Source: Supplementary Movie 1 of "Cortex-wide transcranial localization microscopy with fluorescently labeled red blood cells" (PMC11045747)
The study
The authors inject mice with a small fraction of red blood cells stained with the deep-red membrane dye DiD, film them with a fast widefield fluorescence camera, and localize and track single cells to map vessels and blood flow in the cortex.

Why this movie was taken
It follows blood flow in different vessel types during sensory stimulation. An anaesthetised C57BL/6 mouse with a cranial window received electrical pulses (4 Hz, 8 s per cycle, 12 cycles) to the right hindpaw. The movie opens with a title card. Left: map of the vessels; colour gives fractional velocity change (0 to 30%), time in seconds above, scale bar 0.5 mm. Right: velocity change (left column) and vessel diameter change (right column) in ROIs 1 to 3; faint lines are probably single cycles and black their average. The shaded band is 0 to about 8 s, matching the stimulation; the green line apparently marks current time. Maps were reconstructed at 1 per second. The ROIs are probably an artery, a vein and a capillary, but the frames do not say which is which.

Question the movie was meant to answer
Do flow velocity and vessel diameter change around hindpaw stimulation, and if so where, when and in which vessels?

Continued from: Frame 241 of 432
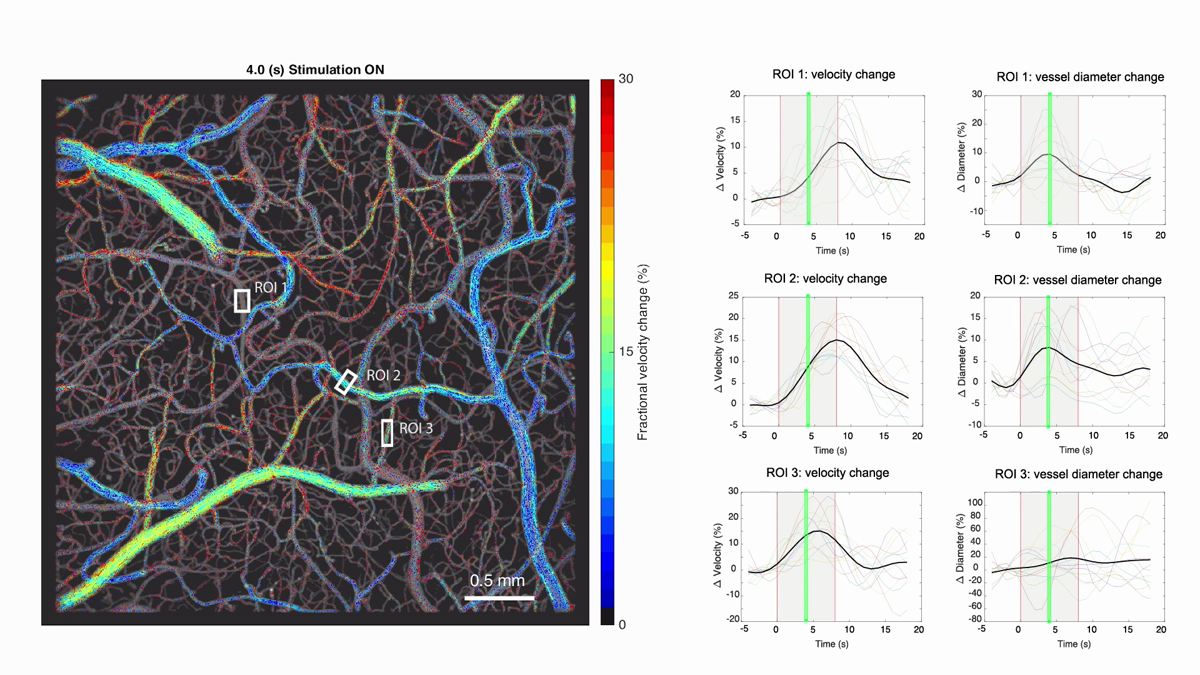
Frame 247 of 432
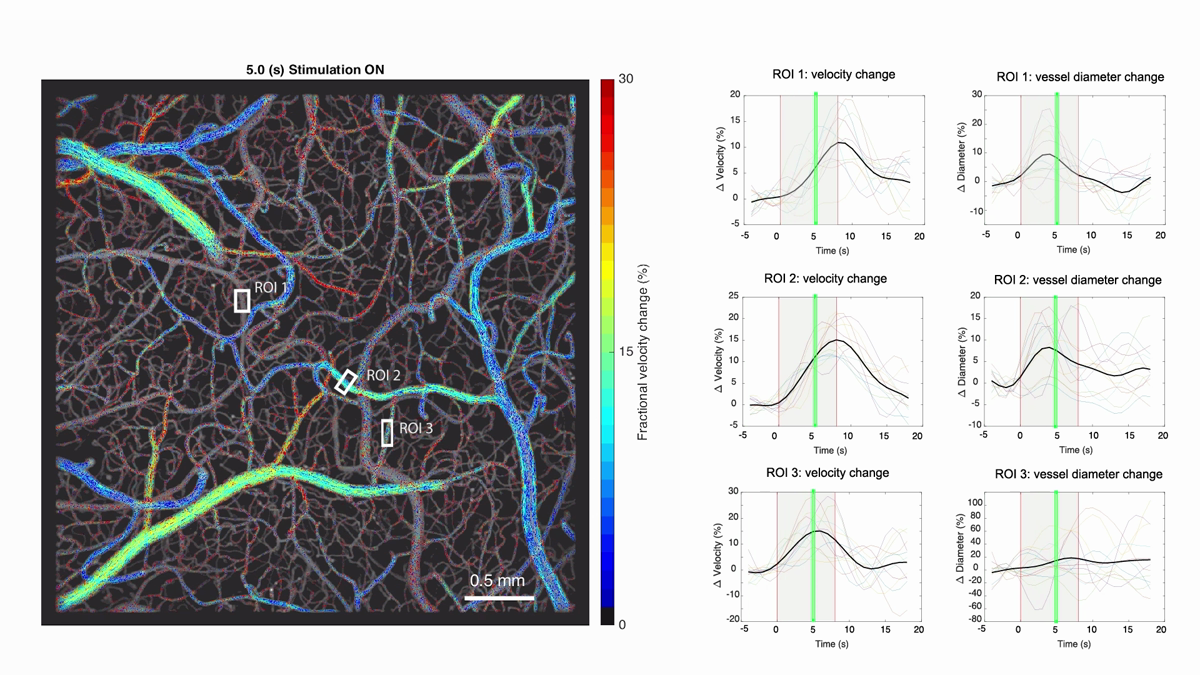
Hyperaemia is passing from widening into faster transit while the hindpaw pulses continue. From 4.0 to 5.0 s, average diameters in ROIs 1 and 2 slip just below their peaks, but velocities climb from about 5 to 6–7% and from 9 to 11%. Estimated local flow therefore holds, at about 25% above rest at ROI 1 and nearly 30% at ROI 2. At ROI 1 the loss of cross-section alone accounts for the added speed: much the same flow is passing through a narrower lumen. At ROI 2 it accounts for about half, so a little extra inflow may still be arriving there.

ROI 3 velocity is flattening near 15%, so this small vessel approaches its maximum before the other two. On the map both broad trunks roughly hold, and a thin branch beside ROI 1 stays above 25% along its length, supporting local recruitment.

ROI 1 itself lies on a sparsely coloured vessel that the arcade crosses without visibly joining. It may therefore be a vein, and its widening could be passive filling by extra inflow instead of arteriolar relaxation.

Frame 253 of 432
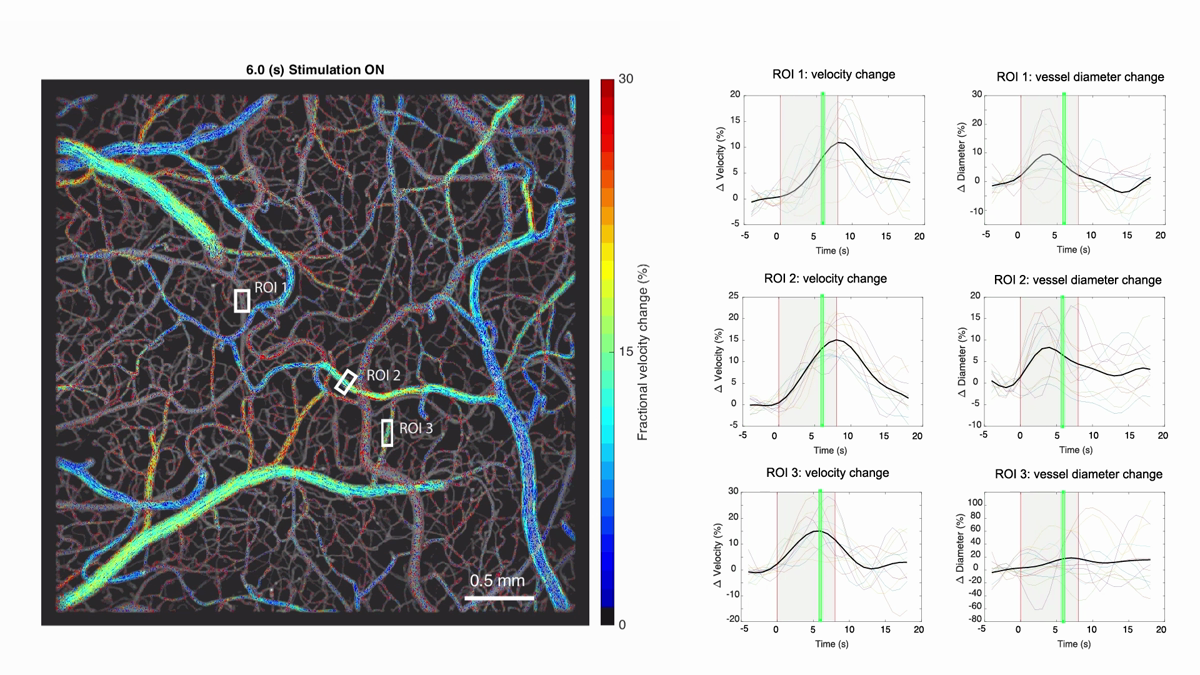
The response is levelling off in the trunks while the pial network that probably feeds the tissue goes on accelerating. From 5.0 to 6.0 s, red cells in both broad trunks stay about 13 to 15% above baseline, no longer gaining. Cells in the vessel through ROI 2 accelerate to about 15% toward the far trunk, and the arcade near ROI 1 rises from about 7% to 8–11%. Because this arcade loops between larger vessels, as pial arteries do, it is probably arterial, along with ROI 2 and the far trunk. The far trunk's small rise would then fit an artery whose supply extends beyond the active cortex.

ROIs 1 and 2 keep narrowing as velocity climbs to about 8% and 13%, so narrowing probably contributes to speed. ROI 3 velocity is at its roughly 15% peak. Its vessel runs on to meet the lower trunk, and the two share an early time course unlike the arcade's, so ROI 3 may be a small tributary.

The thin branch beside ROI 1 loses its continuous fast path, while two branches joining the lower trunk still exceed 20%; microvascular recruitment is uneven and not yet receding everywhere.

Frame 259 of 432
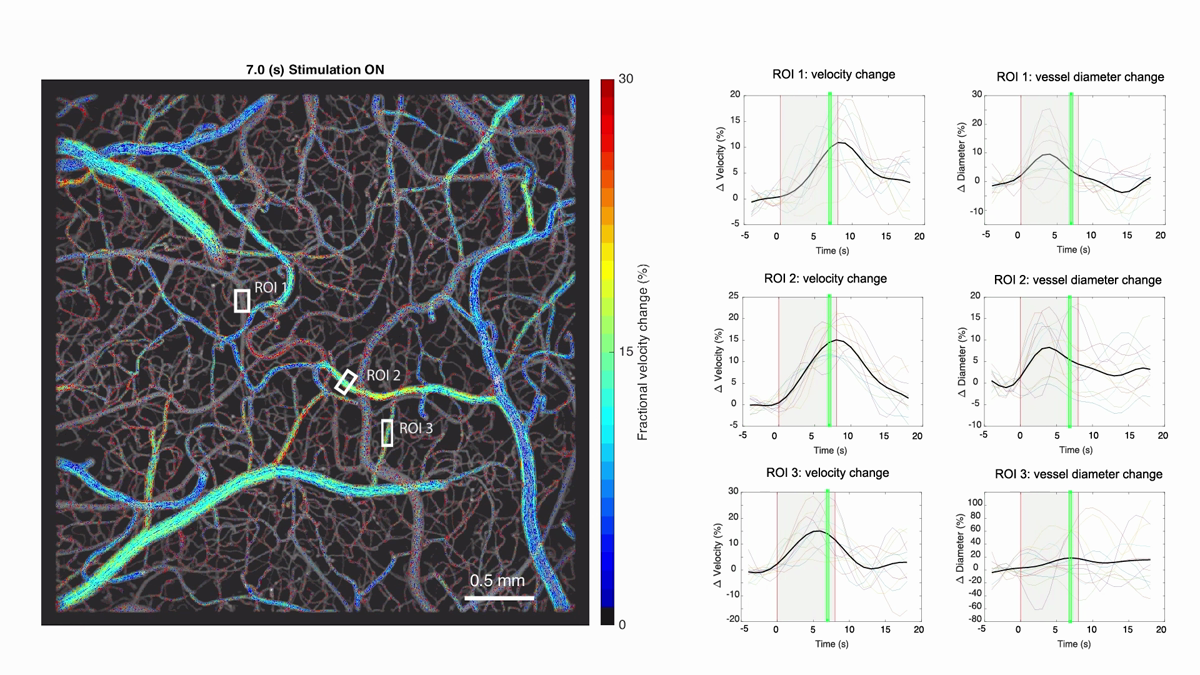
The cortex remains hyperaemic, now in a plateau whose parts are drifting apart. From 6.0 to 7.0 s, red cells in both broad trunks slow slightly, from about 13–15% to 11–13% above baseline along their length, and several thin branches slow in the same map. A shift of one or two per cent shared by separate vessels resembles the fluctuation seen before the stimulus, so it is not yet evidence that recovery has begun. If it lasts, easing demand as neurons adapt, recovering tone or slow venous distension could explain it.

The probable pial artery through ROI 2 still gains a little speed, and the arcade near ROI 1 rises slightly. Yet average diameters at ROIs 1 and 2 fall to about 4–5% above rest as velocities reach about 10% and 14–15%, so estimated flow slips from about 22% to 19% at ROI 1 and is nearly flat, near 27%, at ROI 2. Acceleration there therefore probably reflects narrowing more than rising flow.

ROI 3 velocity has just turned down, to about 14%, which would fit perfusion beginning to ease in its territory.

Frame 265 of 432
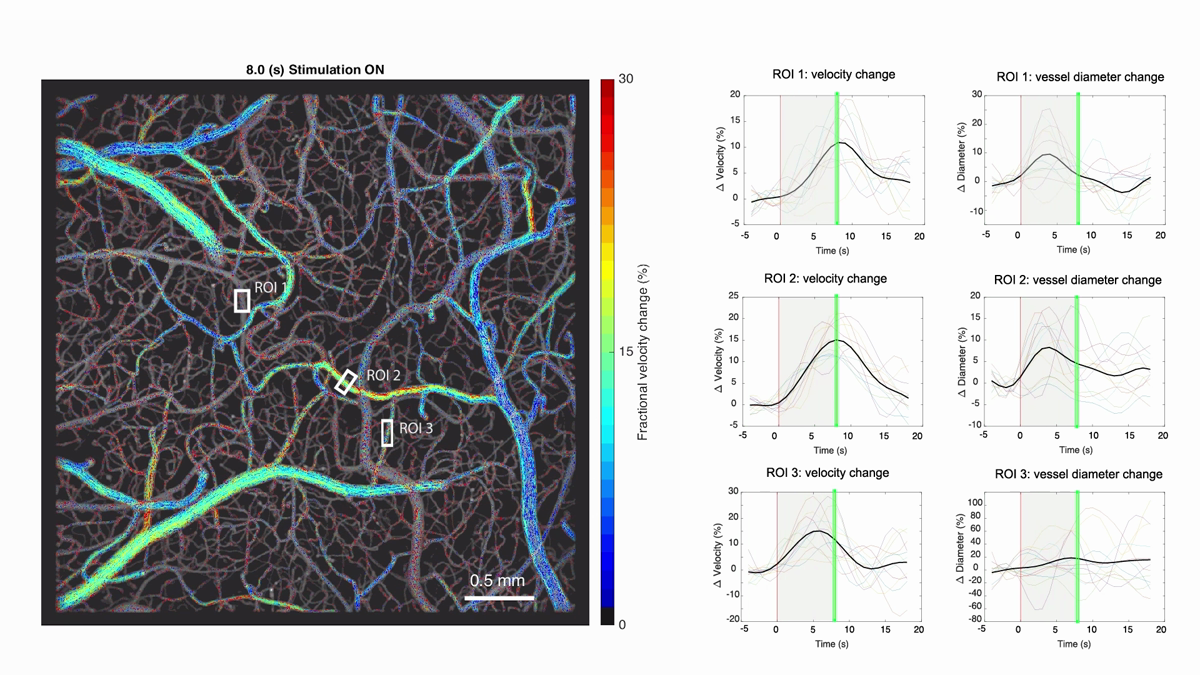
As the pulse train ends, the cortex's probable pial arteries are still accelerating while ROI 3 falls back. From 7.0 to 8.0 s, red cells in the ROI 2 vessel go from about 15% to 16–17% above baseline on the run to the far trunk, and the arcade near ROI 1 climbs from about 11% to 13–14%. In the averages, velocities at their maxima (about 11% and 15%) coincide with diameters only about 2–3% and 4–5% up at ROIs 1 and 2. Estimated flow therefore slips to about 16% at ROI 1 and holds near 25% at ROI 2, so narrowing probably still contributes to the speed.

Both broad trunks edge up to about 12–14%, and the thin branches disagree: one joining the lower trunk regains about 20%, the one from near ROI 2 eases only slightly. The circulation is therefore still broadly hyperaemic at the last pulse. ROI 3 velocity drops to about 11–12%, which may be early recovery in that one small vessel but does not describe the whole microvascular bed. The map shows almost no colour inside ROI 1, so its response rests on the trace alone.

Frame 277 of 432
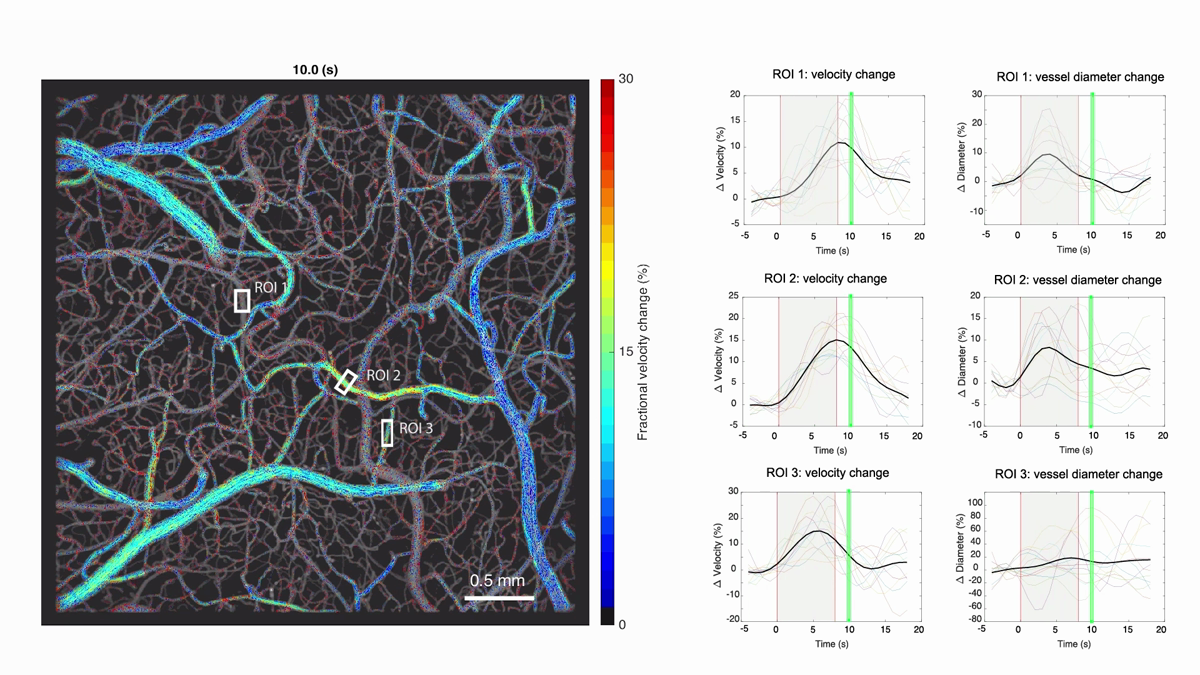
With the pulses over, the cortical circulation begins a gradual return toward rest, which fits vasodilator signals fading and vascular tone recovering over seconds. The quickest visible fall is in the thin branch from near ROI 2 to the lower trunk, whose red cells drop from almost 20% to about 12% above baseline within a second of the last pulses. From 8.0 to 10.0 s, cells in both broad trunks slow more gently, from about 12–14% to 10–12% along their length, and the arcade near ROI 1 eases from about 13–14% to 11–12%.

The ROI 2 vessel holds at about 16–17% through 9.0 s and eases to about 14–15% by 10.0 s. In the averages, velocity has just turned down at ROIs 1 and 2 (to about 10% and 13%) while diameters keep shrinking to about 1% and 3–4% above rest. Narrowing can no longer offset the loss of speed, so estimated flow is falling at both sites, to roughly 11% and 21% above rest.

ROI 3 velocity has already dropped to about 5%, so this small vessel recovers well ahead of ROI 2. It need not represent the whole bed, and other branches must be carrying ROI 2's remaining extra flow.

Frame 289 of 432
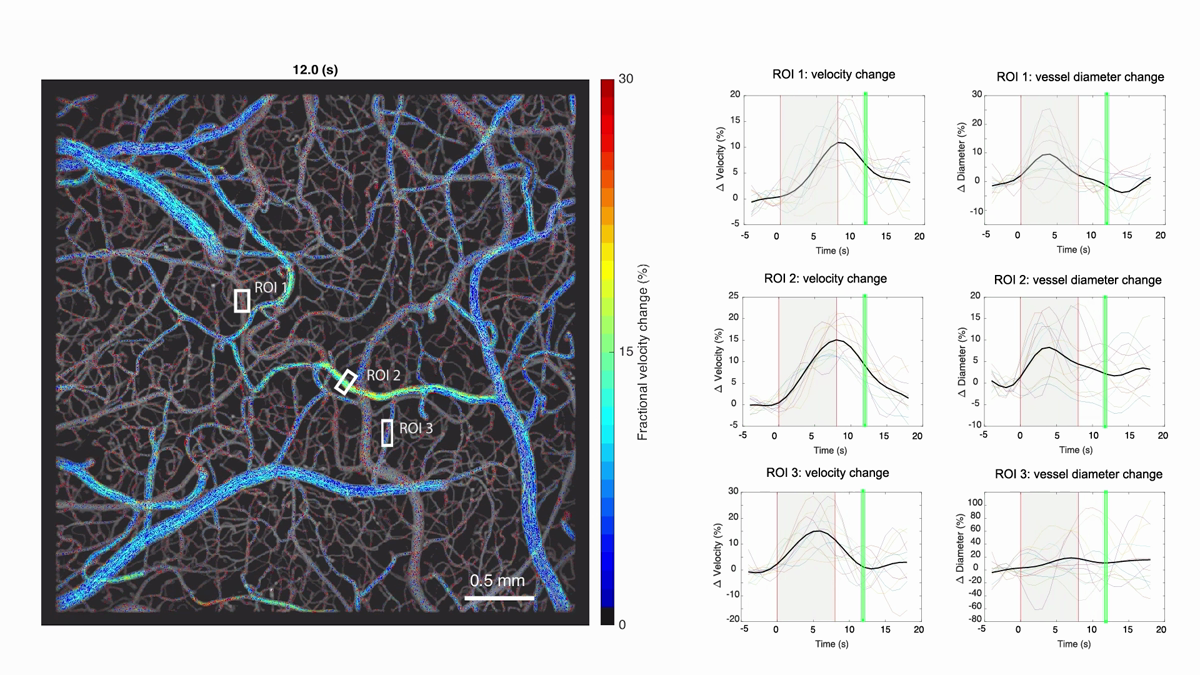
The cortical circulation is shedding most of its extra flow, with the ROI 2 vessel the slowest to let go. From 10.0 to 12.0 s, red cells in both broad trunks slow step by step from about 10–12% to 7–8% above baseline, as expected if these probable veins are collecting less blood from the recovering bed. ROI 3 velocity is back within about 1% of rest, so its early recovery is now nearly complete.

In the averages, ROI 1 velocity falls to about 6–7% while its diameter slips 1–2% below baseline, leaving estimated flow only about 3–4% up. Tone may be overshooting there, but the cycles scatter too widely to be sure. ROI 2 falls to about 9% velocity and 2% diameter, or roughly 14% extra flow.

The ROI 2 vessel still reads about 13% on the map, higher than its trace, so its lag is clearer than its exact size. Slow decay of dilator signals downstream could sustain it.

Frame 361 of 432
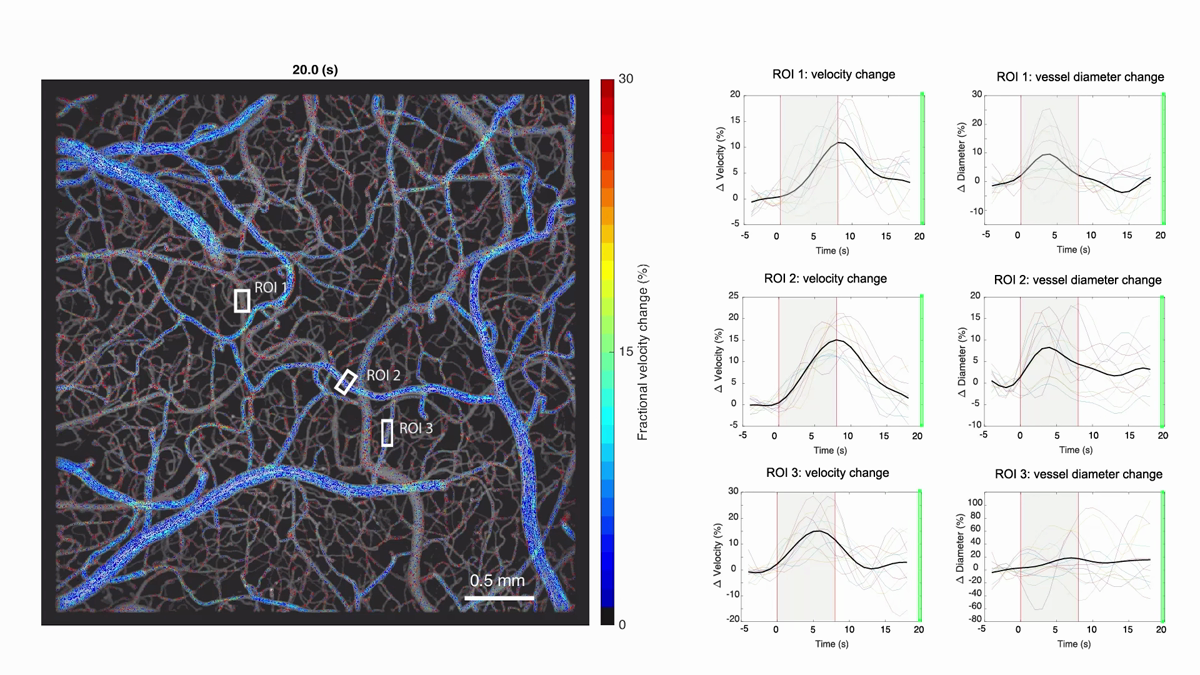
The cortical circulation returns close to rest about 10 s after the pulses end, consistent with dilator signals fading. Red cells in the ROI 2 vessel slow along its whole run from about 13% at 12 s to 9% at 13–14 s, then more gradually, to about 7% by 20 s, where the map holds. Both broad trunks and the arcade near ROI 1 settle at a similar level. Each still reads only about two points above its own pre-stimulus value, too little to say which recovers last. The fine-vessel speckle is as dense at 20 s as when it appeared at 1 s, so that part of the signal does not track the stimulus.

The ROI 1 vessel narrows to 3–4% below baseline near 14–15 s, then recovers, while velocity is still about 4% up. Estimated flow thus briefly dips to or just below rest, suggesting overshooting tone or elastic recoil, although cycle scatter leaves this uncertain. By 18 s, ROI 2 velocity is only about 2% up with diameter about 3% up. Velocity and diameter therefore both respond at ROIs 1 and 2, but on different time courses; ROI 3 shows mainly the faster velocity transient.

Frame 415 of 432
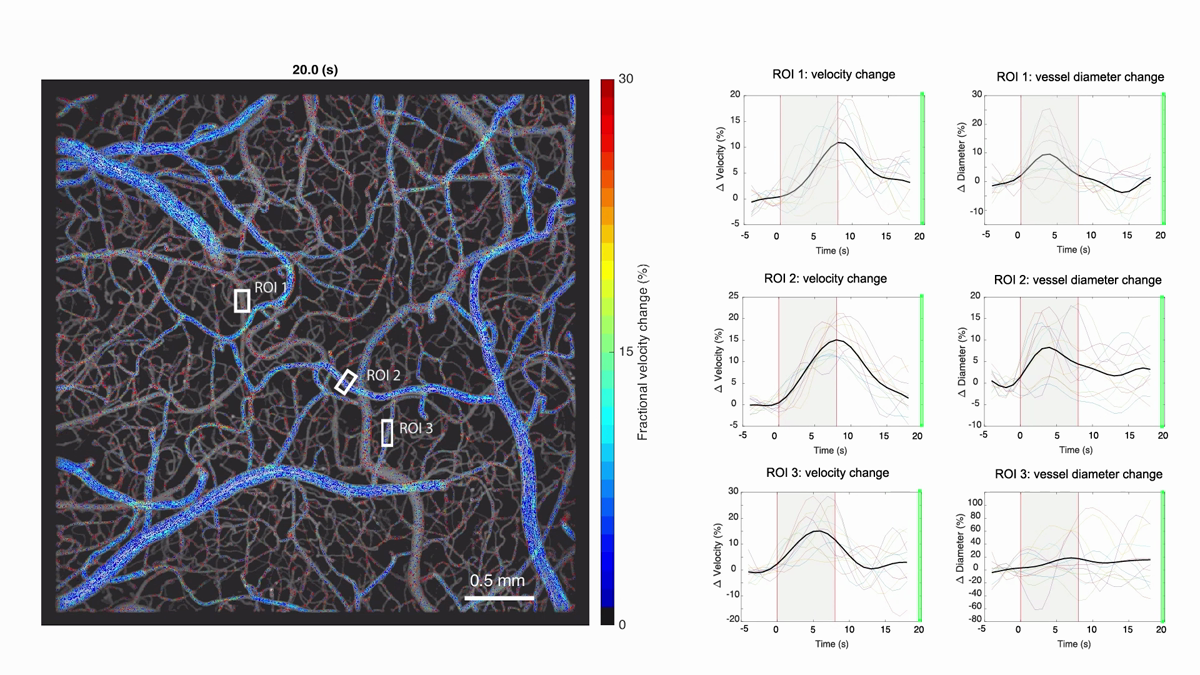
The cortical circulation shows no further change: the clock stays at 20.0 s and the same final map is held, so the few-per-cent residual speed in the trunks and the arcade near ROI 1 is the last state sampled, not a sustained plateau.

That state is near rest but not clearly back to it. By 18 s, where the averages end, velocity and diameter together put estimated flow roughly 6–8% above rest at ROIs 1 and 2, and ROI 3 red cells are again about 3% faster after nearly reaching baseline at 13 s. Slow vascular relaxation or spontaneous vasomotion could explain this, but the cycles scatter too widely to decide.

The movie therefore supports a transient, spatially uneven hyperaemia in which diameter peaks before velocity at ROIs 1 and 2. It leaves ROI 3 dilation unresolved, and my artery and vein assignments, including the trunks as veins, remain inferences without flow direction.

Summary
Active cortical neurons recruit blood by relaxing upstream vessels. In other work, neuronal, glial and endothelial signals relax arteriolar smooth muscle, lowering resistance and speeding red cells downstream; anaesthesia slows this coupling and onset order varies between vascular arbours (PMC8270975). Here, tracked DiD-labelled red cells stayed near baseline speed from -8 to -1 s, apart from small fluctuations shared between vessels. By 1 s of hindpaw stimulation, ROIs 1 and 2 had widened about 4–5% with little acceleration. By 4 s they were 8–10% wider, and cells in two broad trunks, probably veins, moved about 14–17% faster. ROI 3 velocity peaked at about 15% at 5–6 s. ROIs 1 and 2 then narrowed while their velocities climbed to about 11% and 15% near 8 s. Velocity times area puts their flow peak earlier, at about 4–5 s and 25–30% above rest, so much of the late acceleration is probably narrowing. After the pulses, speed fell over roughly 10 s. ROI 1 dipped 3–4% below baseline diameter near 14–15 s, and most vessels were within several per cent of resting speed by 20 s. Neuronal activity and dilator signals were not measured.

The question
Partly answered. Velocity rises and falls around stimulation in all three ROIs, and diameter does so in ROIs 1 and 2. Frame 133 shows rest and the full averaged traces; frames 223–241 show early widening and spreading acceleration; frame 265 shows velocity near its maximum with diameter already falling; frames 277–361 show recovery. The response is uneven and spread over much of the field: broad trunks, thin branches joining them and the ROI 2 vessel accelerate strongly, while the far trunk changes little. ROI 3 dilation is unresolved because its cycles scatter from about -60 to +100%. Vessel types are not labelled, and the map shows almost no signal inside ROI 1, so that response rests on its trace. Speckle in the finest vessels steps up at 1 s and never reverses, so it is not evidence of capillary recruitment. No unstimulated control tests specificity.

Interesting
1. Diameter peaks near 4 s but velocity near 8 s in ROIs 1 and 2. A nearly steady, then falling, flow squeezed through narrowing vessels would give this. The order is fairly secure, the mechanism uncertain; if diameter is inferred from tracked cells, it could also depend on how many cells are sampled. Smooth-muscle calcium imaging with independent plasma-label diameter measurements, across stimulus lengths, would test it.

2. Two groups of vessels keep different time. The broad trunks, the thin branches joining them and ROI 3, whose vessel meets the lower trunk, are near their fastest by 4–6 s, though some branches stay fast to 8 s; the ROI 2 vessel and the arcade passing ROI 1 peak near 8–9 s, and ROI 2 still reads about 13% at 12 s. Trunk velocity therefore peaks with estimated flow, as expected of veins of steady calibre, while dilating arteries would show their speed late. ROI 3 may then be a small tributary and not a capillary. The timing is moderately certain, the identities are not. Flow direction, arterial labelling and neuronal calcium maps would separate these.

3. ROI 1 narrows below baseline near 14–15 s while velocity remains about 4% up. Tone may overshoot, or the vessel may recoil. Confidence is low given cycle scatter. More cycles, longer rest, sham stimulation and vasoconstrictor blockade would test it.

